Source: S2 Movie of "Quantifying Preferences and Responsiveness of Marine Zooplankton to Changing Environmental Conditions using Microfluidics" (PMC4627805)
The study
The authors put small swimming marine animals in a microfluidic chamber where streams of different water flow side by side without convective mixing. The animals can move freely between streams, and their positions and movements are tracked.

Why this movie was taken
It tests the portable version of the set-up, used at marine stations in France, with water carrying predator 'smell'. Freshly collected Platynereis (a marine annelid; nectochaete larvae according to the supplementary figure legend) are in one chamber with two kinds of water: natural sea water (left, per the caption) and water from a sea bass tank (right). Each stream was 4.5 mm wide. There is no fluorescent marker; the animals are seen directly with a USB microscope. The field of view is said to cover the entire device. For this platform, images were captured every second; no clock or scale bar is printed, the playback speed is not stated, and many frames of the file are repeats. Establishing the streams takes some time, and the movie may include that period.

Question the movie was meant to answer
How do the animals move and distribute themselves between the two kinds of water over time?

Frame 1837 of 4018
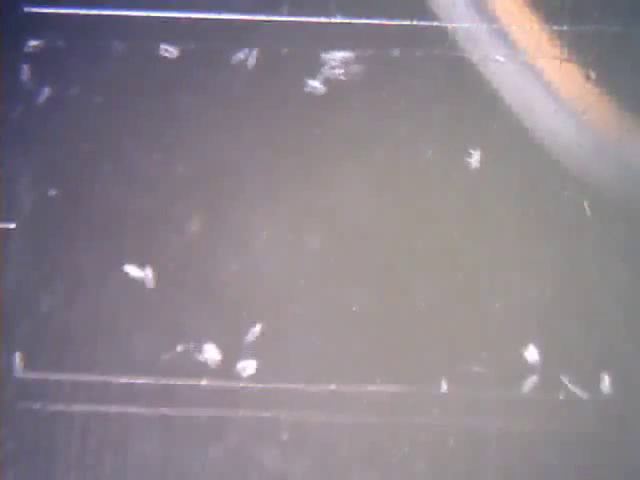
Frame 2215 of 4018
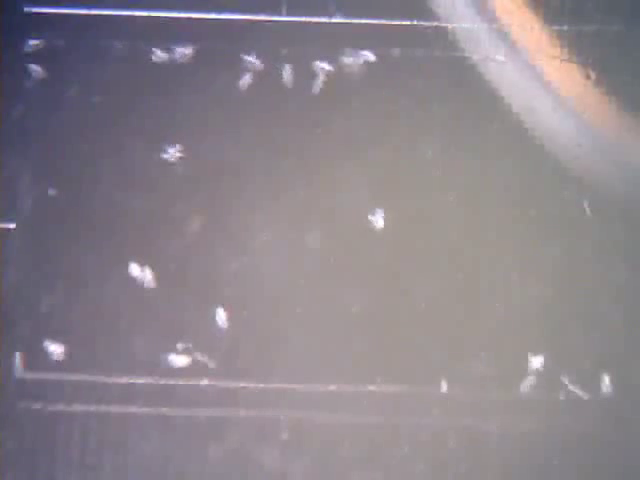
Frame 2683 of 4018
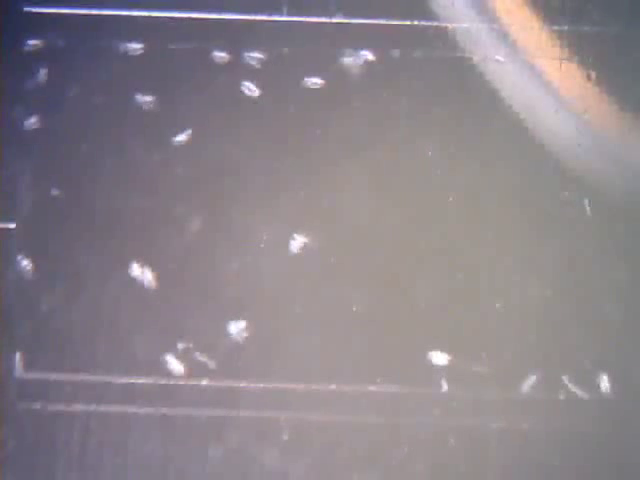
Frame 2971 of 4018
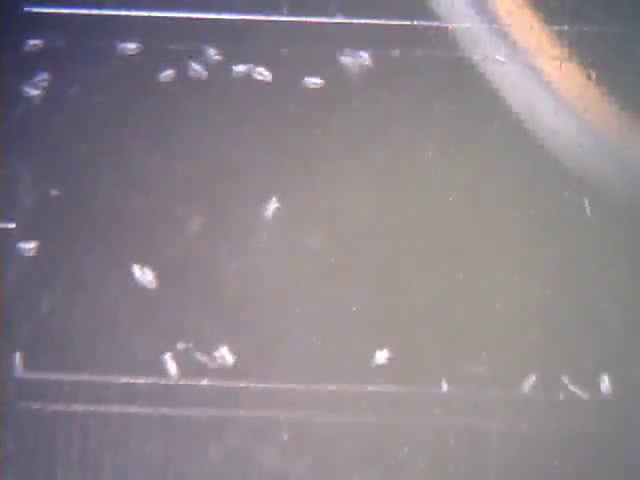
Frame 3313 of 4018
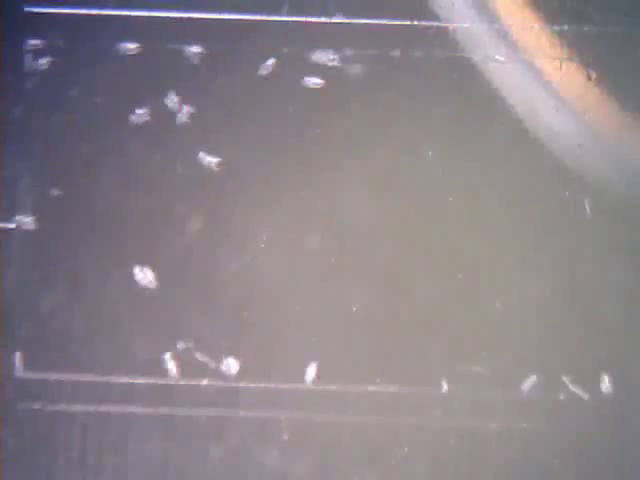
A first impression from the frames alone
A visiting larva docks crosswise on a resting larva, and the two settle into a lasting side-by-side pair. Seen: one larva keeps the same place and heading from frame 1 to about 1606. A second swims down from the shaded corner and by 1721 lies against it almost at right angles, forming a T. The angle then narrows (1835, 1950), and by about 2065 they lie nearly parallel. By 2868–3313 they make one compact outline with a spiky edge, which turns slowly through 3556–4015. The resident, previously fixed, now changes heading. Established: nereid larvae and juveniles near settlement secrete mucus from parapodial spinning glands and build tubes. Inference: the gradual alignment suggests adhesion, shared mucus or tactile orientation rather than a chance stop, because other contacts (the loose ring, the upper-wall pairs) break up. A sick or stuck resident that traps the visitor is the main alternative.

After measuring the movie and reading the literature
Worm larva parks beside a motionless one
One worm larva bumped crosswise into another that had not moved all movie, swung round to lie nearly alongside it and stayed to the end, a single event that an ordinary collision with a motionless body could explain, although sticking by mucus could not be tested.

What cannot be tested comes first: whether the resident larva is alive, whether mucus joins the two, and what larvae do with dead larvae or beads. The plot of this experiment (Figure F) could not be opened.

Seen, once: a larva in the left part of the chamber keeps its place to 0.2 pixel and its heading to 1 degree until frame 1695. A second larva comes down from the shaded corner and from 1702 touches its flank, about 80 degrees to it. It swings round: 56 degrees at 1842, 41 at 1982, 15 at 2122, crossing zero soon after 2192 and then keeping a shallow V. The resident, fixed until then, tilts by 20-30 degrees. They stay together to the end. The late slow turn is mostly the picture shifting by 12 pixels; corrected for the wall, the resident barely turns and the visitor slides along it.

The first reader argued for adhesion or touch because other contacts break up. On the open floor I counted three larva-larva contacts; only this one lasted (2310 frames against 28 and 182). That part holds. But the lasting contact is with an unusual partner. The resident's heading ranges over 3 degrees, like debris (1-3), and none of 33 other resting stays was so still. Its flicker is below that of seven other larvae, though also below that of debris, so this measure is not decisive. Long rests also occur without contact, in two larvae.

Against the plain-collision reading: a turn as large as the visitor's is rare, 3 of 33 stays, although turns like the resident's tilt are common, 14 of 33. The comparison with inert objects is weak. The larva near the twig turned while still 3-6 pixels off and then held its heading near it; the one by the straight debris was 25 pixels away. So the movie does not show that larvae align with inert things.

My best account, inferred at about 60%, is that a larva ran into a motionless elongated body, stayed and pivoted, pushing it a little. Mucus adhesion or trapping remains at about 25%. Overlap without contact is unlikely, since the resident moved only after arrival. The cause is open.

In S1, larvae overlap for tens of frames, but no such docking was seen. The paper, in what I read, mentions pausing and clustering but no pairs. The nearest opened result is Platynereis larvae staying after contact with a diatom biofilm; what is left as new is a single docking on another larva. Seven searches found no paired resting in nereid larvae. Interest is low until it is repeated with live, dead and bead partners.

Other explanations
(a) Mucus adhesion, including a stuck resident trapping the visitor: about 25%, untested. For: the only lasting contact of 3; nereid mucus tubes. Against: no thread resolved; the visitor slides about 12 px along the resident, though weak mucus would allow that. (b) Active tactile or social orientation: about 8%. For: smooth closing from 80 deg; such a large turn is rare (3 of 33). Against: zero is crossed and a V kept; single case; motionless partner. (c) Overlap at different depths without contact: about 5%. For: joint area shrinks by about 10%. Against: the visitor stopped at the resident's edge and the resident tilted only afterwards. (d) Camera or compression artefact: about 2% for the docking (wall static until about 3400); it does account for most of the late 'turn'.

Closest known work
Nearest opened: PMC13641892 (passages): Platynereis larvae contacting a diatom biofilm slow, crawl and stay. Same: a larva stays after contact. Different: the partner here is another larva; what is left as new is one crosswise-to-alongside docking on a motionless larva. PMC4627805 (source, opened): pausing and clustering only. PMC11407872 (passages opened): microalgal biofilm induces settlement; conspecifics named only as a general cue. PMC8477482, PMC6894799 (passages opened): mucus tubes in juveniles. PMC10300678 (passages opened): theory of contact reorientation and clustering of confined spherical swimmers. PMC6294549 (abstract only, not opened): startle to water vibration. No paper on paired resting of nereid larvae found in 7 searches.

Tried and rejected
Rejected on recheck: the claim that larvae park and turn in contact with debris (gaps 25 px, and 3-6 px during the turn). Capture-interval folding gave no clear period. Global phase correlation for drift was replaced by a wall landmark; two upper landmarks matched poorly. One enlarged sheet in a check missed the pair; a check replaced it. The census omits the crowded, dim upper wall and tube area and misses small or dim pairs; the 3137-3410 group was not counted by it. The 33 stays were tallied from a check leaving out debris, the resident, the pair and blobs merged with marks; one animal can give several stays, some near walls.

